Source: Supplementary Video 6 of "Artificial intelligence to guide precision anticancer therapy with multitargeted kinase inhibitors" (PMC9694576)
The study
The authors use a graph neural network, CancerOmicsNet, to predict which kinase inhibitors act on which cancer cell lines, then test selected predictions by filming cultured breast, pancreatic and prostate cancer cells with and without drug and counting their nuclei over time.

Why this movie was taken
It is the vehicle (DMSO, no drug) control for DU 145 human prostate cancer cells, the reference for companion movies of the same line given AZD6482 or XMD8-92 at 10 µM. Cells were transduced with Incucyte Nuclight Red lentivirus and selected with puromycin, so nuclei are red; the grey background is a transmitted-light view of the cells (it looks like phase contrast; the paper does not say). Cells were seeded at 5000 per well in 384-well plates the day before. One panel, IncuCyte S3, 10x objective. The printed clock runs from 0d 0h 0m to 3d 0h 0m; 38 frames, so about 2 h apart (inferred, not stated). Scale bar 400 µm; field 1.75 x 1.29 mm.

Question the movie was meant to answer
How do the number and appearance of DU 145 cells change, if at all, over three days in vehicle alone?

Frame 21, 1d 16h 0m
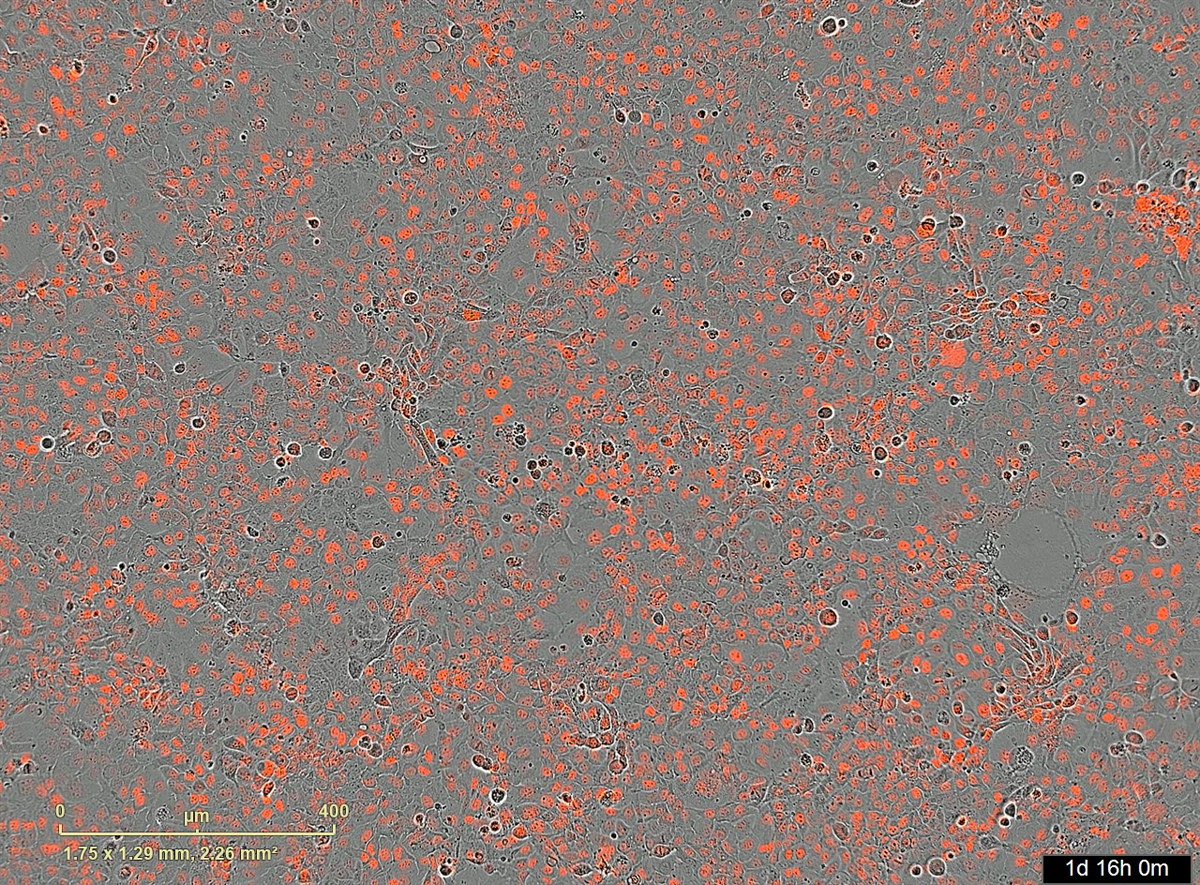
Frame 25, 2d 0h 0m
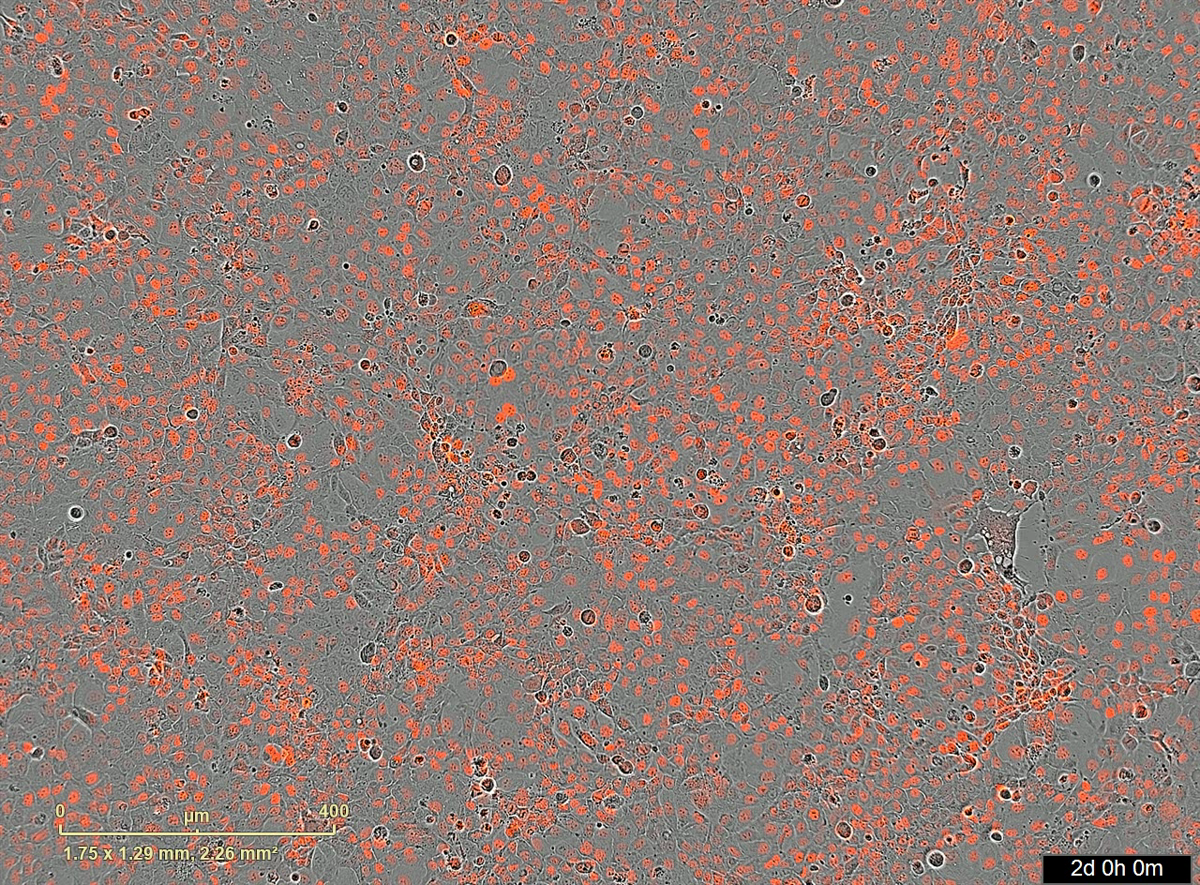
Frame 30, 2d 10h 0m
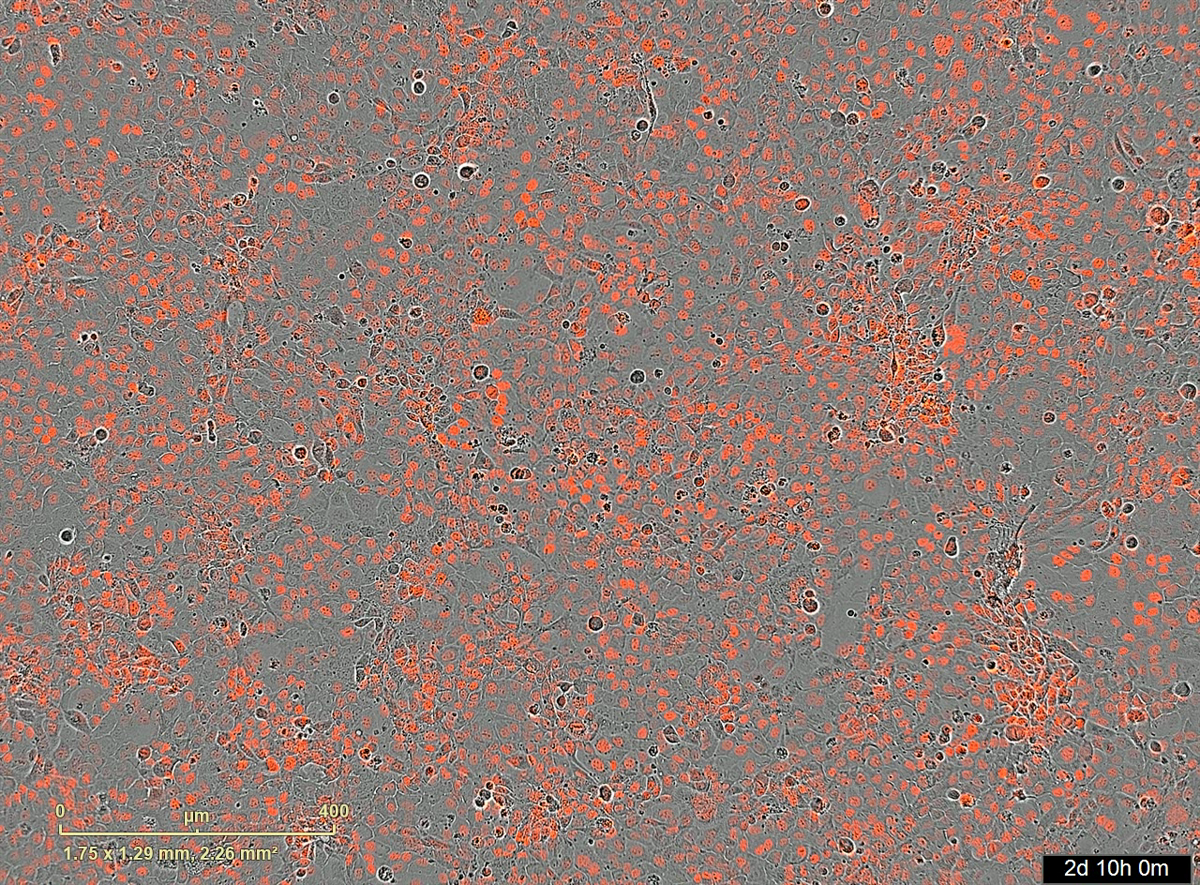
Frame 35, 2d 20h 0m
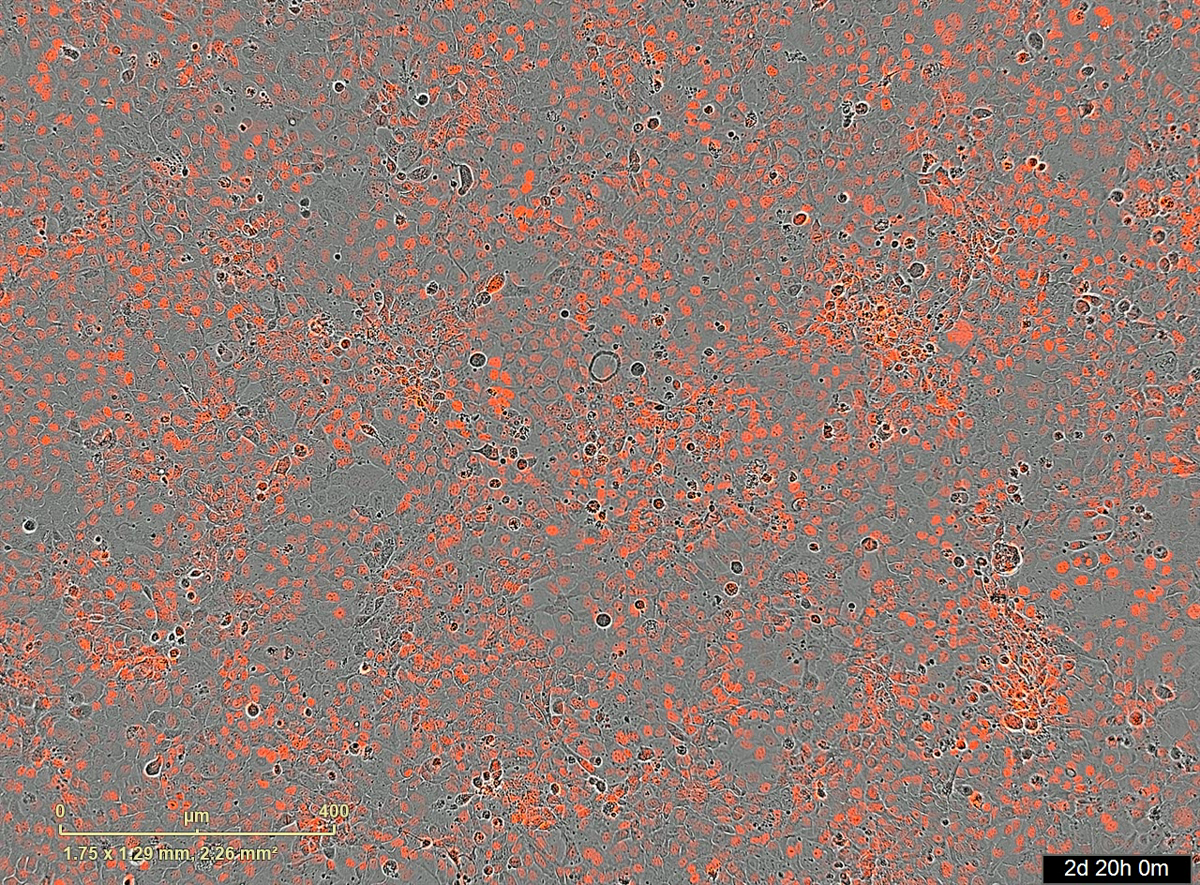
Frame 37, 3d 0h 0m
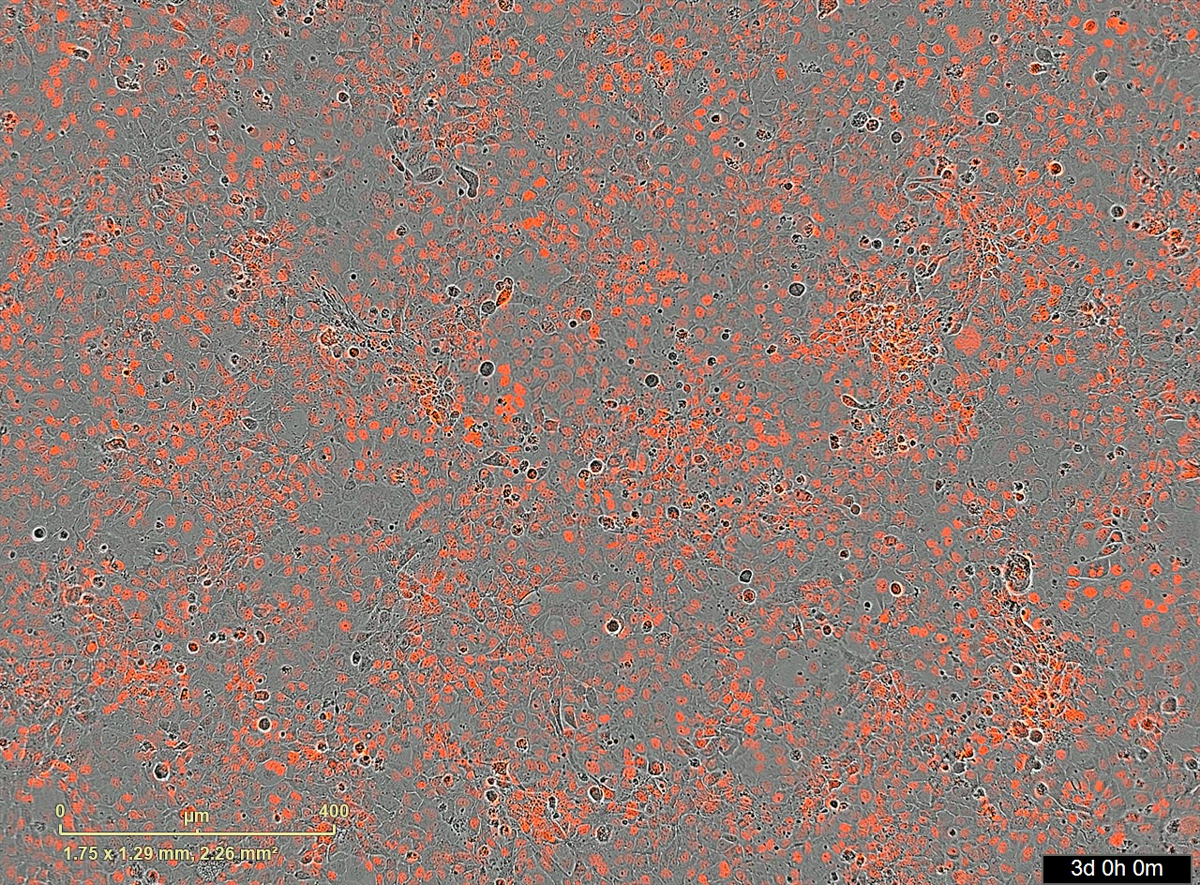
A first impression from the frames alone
A giant cell contracts, respreads and contracts again before staying rounded. Frames: by 48h the thin giant pulls into a dark, vesicle-laden body with drawn-out anchor points. It is round at 50h, a smooth sheet over 100 µm wide again at 56h, and collapsed at 58h. From about 62h it stays rounded to 72h. Notes and frames 9-16 show a similar collapse at 16-18h with respreading by 30h, so this is at least the third contraction of what is probably the same cell. Known: rounding usually means mitosis, death or loss of adhesion, and mitosis or death would normally end in division or break-up. Neither is resolved here. Inference: the cell may switch between a spread adhesive state and a high-tension contracted state, or may repeatedly enter and slip out of mitosis. Sampling is every 2 h, so shorter cycles could be missed. One cell only.

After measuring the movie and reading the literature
A giant cancer cell probably fails to divide twice
One giant, three-nucleus prostate cancer cell, given no drug, pulled in and spread out again twice about 30 hours apart and then collapsed a third time; the first two events look like failed divisions and the third like death, but neither is proven.

The shape changes are real and large, in one cell. It starts as a thin sheet with three touching, dim nuclei. It shrinks from about 16,200 to 3,100 µm² between 16 and 18 h, respreads, contracts at 48-50 h to a bright-edged ball of 2,100 µm², is back to about 17,600 µm² at 56 h, and collapses at 58 h for good. Drift and splicing do not explain this; the only repeated frame is the last.

The deciding test, whether nuclear envelopes opened, is only partly answered. A neighbouring large cell gives the positive control: an X-shaped chromosome figure with red through the whole cell, where red area nearly triples and its profile broadens from 1.5 to 5.0. In the giant, the first contraction broadens the profile from 1.9 to 3.4, and red outside the core rises from 0.05 to 0.18 of peak. Yet red area barely changes. At the second contraction red outside the core rises from 0.07 to 0.22, but the profile ratio stays near 1.9 and red area falls. A thick contracted body could produce some of that. My earlier figure, red filling 80-93% of the body, mostly reflects the smaller footprint.

What still favours mitosis is the nuclei themselves. Three touching nuclei become three far-apart nuclei after the first event; those vanish as separate objects at 48 h and several very faint patches follow. Lines crossing the sheet come and go after both events, read here as regressing furrows. The interval, about 30 h, would suit a cell cycle. No plate was caught at either event, and slippage, furrow regression and daughter re-fusion cannot be told apart at 2 h sampling. I put failed mitosis at both events at 0.6.

The third collapse follows by only 8 h, is granular, and becomes more static towards 72 h. Death is likely but untested.

In the XMD8-92 movie a binucleate cell rounds at 12-14 h and respreads with one lobed nucleus, with weak dispersal, then stays spread to 72 h. No repeated case was found in the 2 DU 145 movies examined, and few large cells were followed.

The paper's figures for this line are count and growth-rate plots, and the passages searched do not mention giants. Furrow regression making multinucleate tumour cells, multinucleate cells re-entering mitosis and re-fusing and repeated endomitosis of giants are already in print. What is left is one example in vehicle-treated DU 145.

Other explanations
1. Interphase contraction and respreading (the reader's first idea). For: retraction fibres; red area did not expand; thickness could explain the haze. Against: nuclei are rearranged and change in number or visibility after each event, and discrete nuclei vanish at 48 h. About 0.2 for at least one of the first two events.
2. Mitotic slippage rather than failed cytokinesis. For: no plate or anaphase seen. Against: widely separated nuclei and transient lines after 18 h. A subtype of the main reading; about 0.35 within it.
3. Division into daughters at 18 h, later re-fused, or different cells contracting at 48 h. For: boundary lines at 24-26 h. Against: all three nuclear patches disappear from their places as one body forms, total red within about 20%. About 0.15.
4. Damage, leakage and resealing. Against: red stays in the body. About 0.05.
5. Focus, drift or splice. Against: neighbours unaffected, registration continuous. Below 0.02.

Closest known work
Nearest: PMC2669054 (opened). Same - live video of myxofibrosarcoma lines, furrow starts then reverses, giving multinucleate cells (83 events beside 342 normal divisions in one line). Differs - sarcoma; passages read do not follow one giant through two failures.
PMC4891019 (opened). Same - multinucleate cells re-enter mitosis and daughters often re-fuse. Differs - chrysotile-treated RPE-1 and LC-HK2.
PMC9957731 (opened). Same - long imaging of polyploid giants with envelope breakdown and no cytokinesis, repeatedly. Differs - ovarian cancer organoids with spindle and chromatin markers.
PMC6721694 (opened). Same - slippage and failed cytokinesis followed to later division or apoptosis, also in controls. Differs - heat stress, MGC-803 and MCF-7.
PMC5177773 and PMC9960874: openings only; drug-induced giant cells.
Left as new: one vehicle-treated DU 145 example. No spontaneous DU 145 case turned up in searches.

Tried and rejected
The fraction of the body covered by red was my first dispersal measure; it is confounded by footprint shrinkage and also high at the third collapse, so it no longer counts as evidence. Two pale areas in the AZD6482 movie looked like gaps or thin cells, with no contraction. An automated search for large red blobs mostly caught merged neighbours and gave no usable census. A crop aimed at the intensely labelled giant missed its centre, so nothing is claimed about it. HCC70 and Panc controls were opened but not analysed.

